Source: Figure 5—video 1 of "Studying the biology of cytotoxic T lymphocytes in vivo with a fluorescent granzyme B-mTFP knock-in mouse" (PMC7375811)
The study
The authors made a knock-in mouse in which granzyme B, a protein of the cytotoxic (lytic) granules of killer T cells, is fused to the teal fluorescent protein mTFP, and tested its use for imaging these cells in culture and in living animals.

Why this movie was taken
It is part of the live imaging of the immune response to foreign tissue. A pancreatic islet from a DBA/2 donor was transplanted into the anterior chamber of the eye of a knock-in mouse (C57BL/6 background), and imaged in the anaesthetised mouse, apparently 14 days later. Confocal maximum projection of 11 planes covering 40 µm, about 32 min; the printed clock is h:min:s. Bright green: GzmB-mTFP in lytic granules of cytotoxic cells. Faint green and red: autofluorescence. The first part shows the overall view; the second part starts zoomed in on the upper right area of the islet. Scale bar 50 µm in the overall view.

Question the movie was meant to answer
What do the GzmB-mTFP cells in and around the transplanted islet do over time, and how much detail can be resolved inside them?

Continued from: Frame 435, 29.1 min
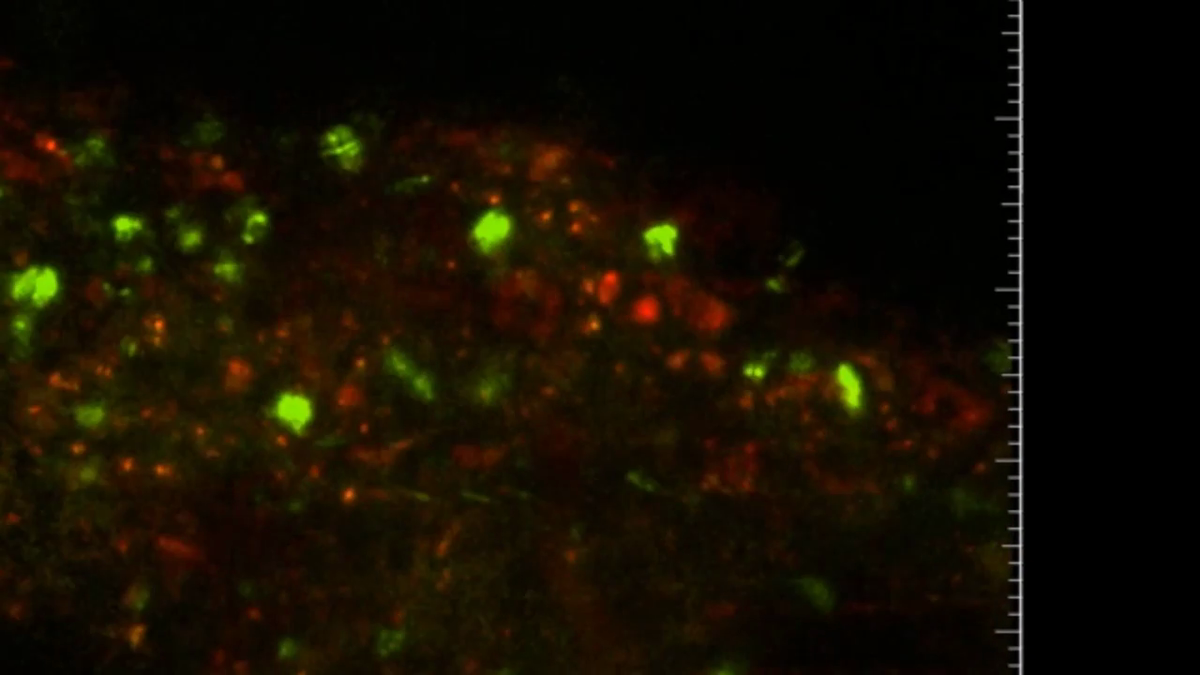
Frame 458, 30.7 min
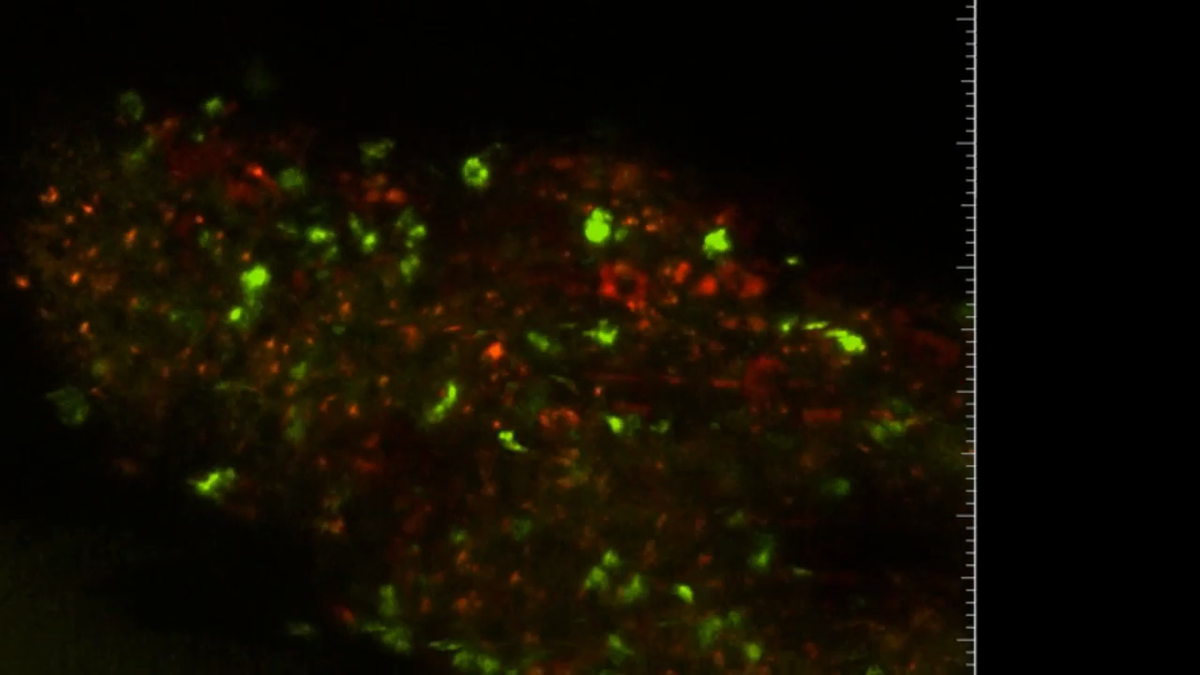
The cytotoxic cell near the autofluorescent body goes from waiting to moving. Its GzmB-mTFP stretches stepwise from a round mass into an oval, briefly a two-lobed rod, then a slim curved band. Its centre ends about 9 µm, one cell diameter, farther from that body after some 6 min of recording. It is probably polarising and crawling away after a long stay close by, during which any direct contact ended minutes earlier; a differing drift at its depth is less likely but possible.

The lower margin cell does the reverse: after crawling it now holds its site, lobed at first and then rounded, and at the end a streak joins it to the small cell behind. Streaks elsewhere at the same steps suggest smear rather than a tail.

At the upper margin, another cell keeps a granule-lined ring around a dark centre through most steps, supporting granules around a nucleus. The brightest cell shows a short side bulge and loses it.

Cells along the graft's far edge come in as the view widens. Others appear abruptly deeper alongside new autofluorescent bodies, favouring depth shift over recruitment. No target visibly dies.

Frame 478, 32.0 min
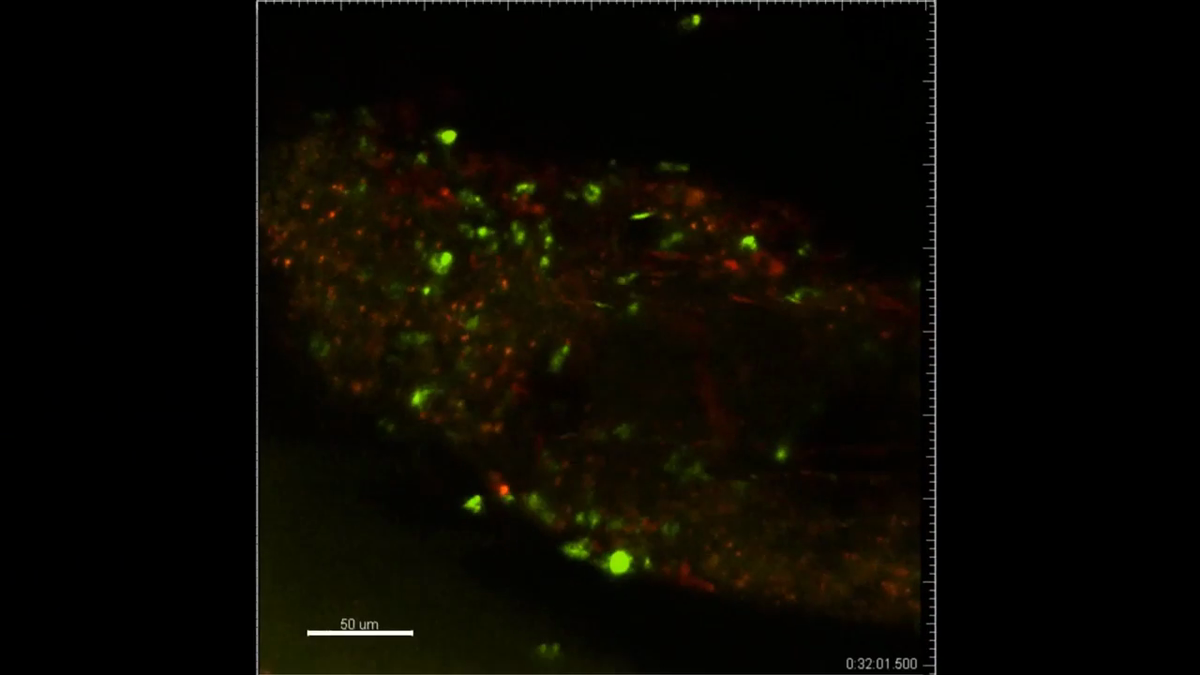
The cytotoxic cells end the recording still spread through and around the graft, as the returning overview, with its clock at 32:01, shows. The slim cell that left the autofluorescent body lengthens into a curved band, shortens, becomes crescent-shaped, then a small dim oval, creeping less than a cell diameter or so farther. This fits repeated protrusion and retraction, though depth probably adds to the last fading.

The lower margin cell that had crawled along the edge fades over about 1.5 min, near 28–30 min of the recording, while the small cell behind it and several autofluorescent bodies nearby persist. It may have moved out of the imaged depth; death or granule loss cannot be excluded but nothing shows either.

The brightest upper-margin cell stays intense until 30 min, then only weak GzmB-mTFP remains near its site. Autofluorescent bodies beside it fade or streak at the same time, and mid-graft tissue has been darkening. Tissue movement explains this better than departure or degranulation.

The very bright round body at the lower margin, about 11 µm across, comes into view unchanged. Because the enlarged part replays the recording, this is not extra proof of long arrest. No target visibly dies, so killing remains untested here.

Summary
The recipient's cytotoxic cells, probably mostly CD8 T cells primed against donor MHC, have infiltrated the islet by clock 0:00. Granzyme B sits in lytic granules which, in killer T cells generally, are drawn to a target contact and released with perforin. Over the 32 min recording, cells trackable for 12 min or more shift by a median of about 8 µm, tissue drift included, so most stay near their sites. A very bright body at the lower margin holds its place, apart from a gap when that tissue leaves the imaged depth. Others move: one margin cell crawls about 40 µm net over 27 min, at 2–4 µm/min when active, and then stops. Another lies against an autofluorescent body at about 7–9 min, sits a few micrometres away from 11 min, and shifts off by roughly 14 µm between 21 and 28 min.

The enlarged part replays this recording (labels 9.5–13.0 min are clock 0:00 to 13:43; the image is then held; labels from 27.2 min run from about 14 to 32 min), so it shows the same cells again. There, margin cells round up, notch, stretch and retract, probably through actin-driven probing or squeezing. Granules shift from packed masses to rings around probable nuclei (12.2 min) and spots in a band (held image, 17–25 min) that comes apart into a compact cell and a dim neighbour (27.8 min). Many abrupt appearances and fadings reflect tissue moving through the imaged depth. No target visibly dies.

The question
The movie answers it partly. GzmB-mTFP cells populate the graft's margin and probably its interior, mostly reshaping locally, with a minority crawling slowly (overview, clock 0:00 to 32:01). This fits the low displacement of CD8 T cells, median about 5 µm, reported on DBA/2 islets in this eye model [PMC7369940]. Within cells, granule-rich cytoplasm, dark probable nuclei and separate granules or small clusters can be resolved: compare the merged signal at 9.7 min, the notched and ring-shaped cells at 12.2 min and the arrowed spots at 25.1 min. Tight packing, a saturated display, projection and motion blur limit certainty about single granules, and none could be followed reliably. Without membrane, target or death markers, the movie does not show synapses, degranulation or killing. Depth shifts also limit claims about arrival, departure and arrest.

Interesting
Neighbouring margin cells differ strongly in GzmB-mTFP (9.7 min). This could mean different activation states, prior release, or CD8 versus NK identity. I am confident of the brightness difference but not its cause, since depth contributes. CD8/NK labelling, depth-corrected imaging and flow cytometry of recovered cells would test it.

One cell crawls along the margin past dim neighbours that hold their sites (10.3 to 13.0 min), and the 28 µm band is probably that cell lined up with one of them (25.1 min). Local antigen, or a cell's own state, may decide which cells stop. Confidence in the crawling is high, in two cells fairly high, in the cause low. Membrane and nuclear labels, calcium reporters and faster volumetric imaging would decide.

A cell curves around an autofluorescent body, separates by a few micrometres, lingers about ten minutes, then moves off (overview, clock 6 to 28 min). This may be inspection without killing, or just chance proximity. Confidence in the departure is moderate, and in inspection low. Labelled donor islets with calcium and caspase reporters, compared with syngeneic grafts, would test it.

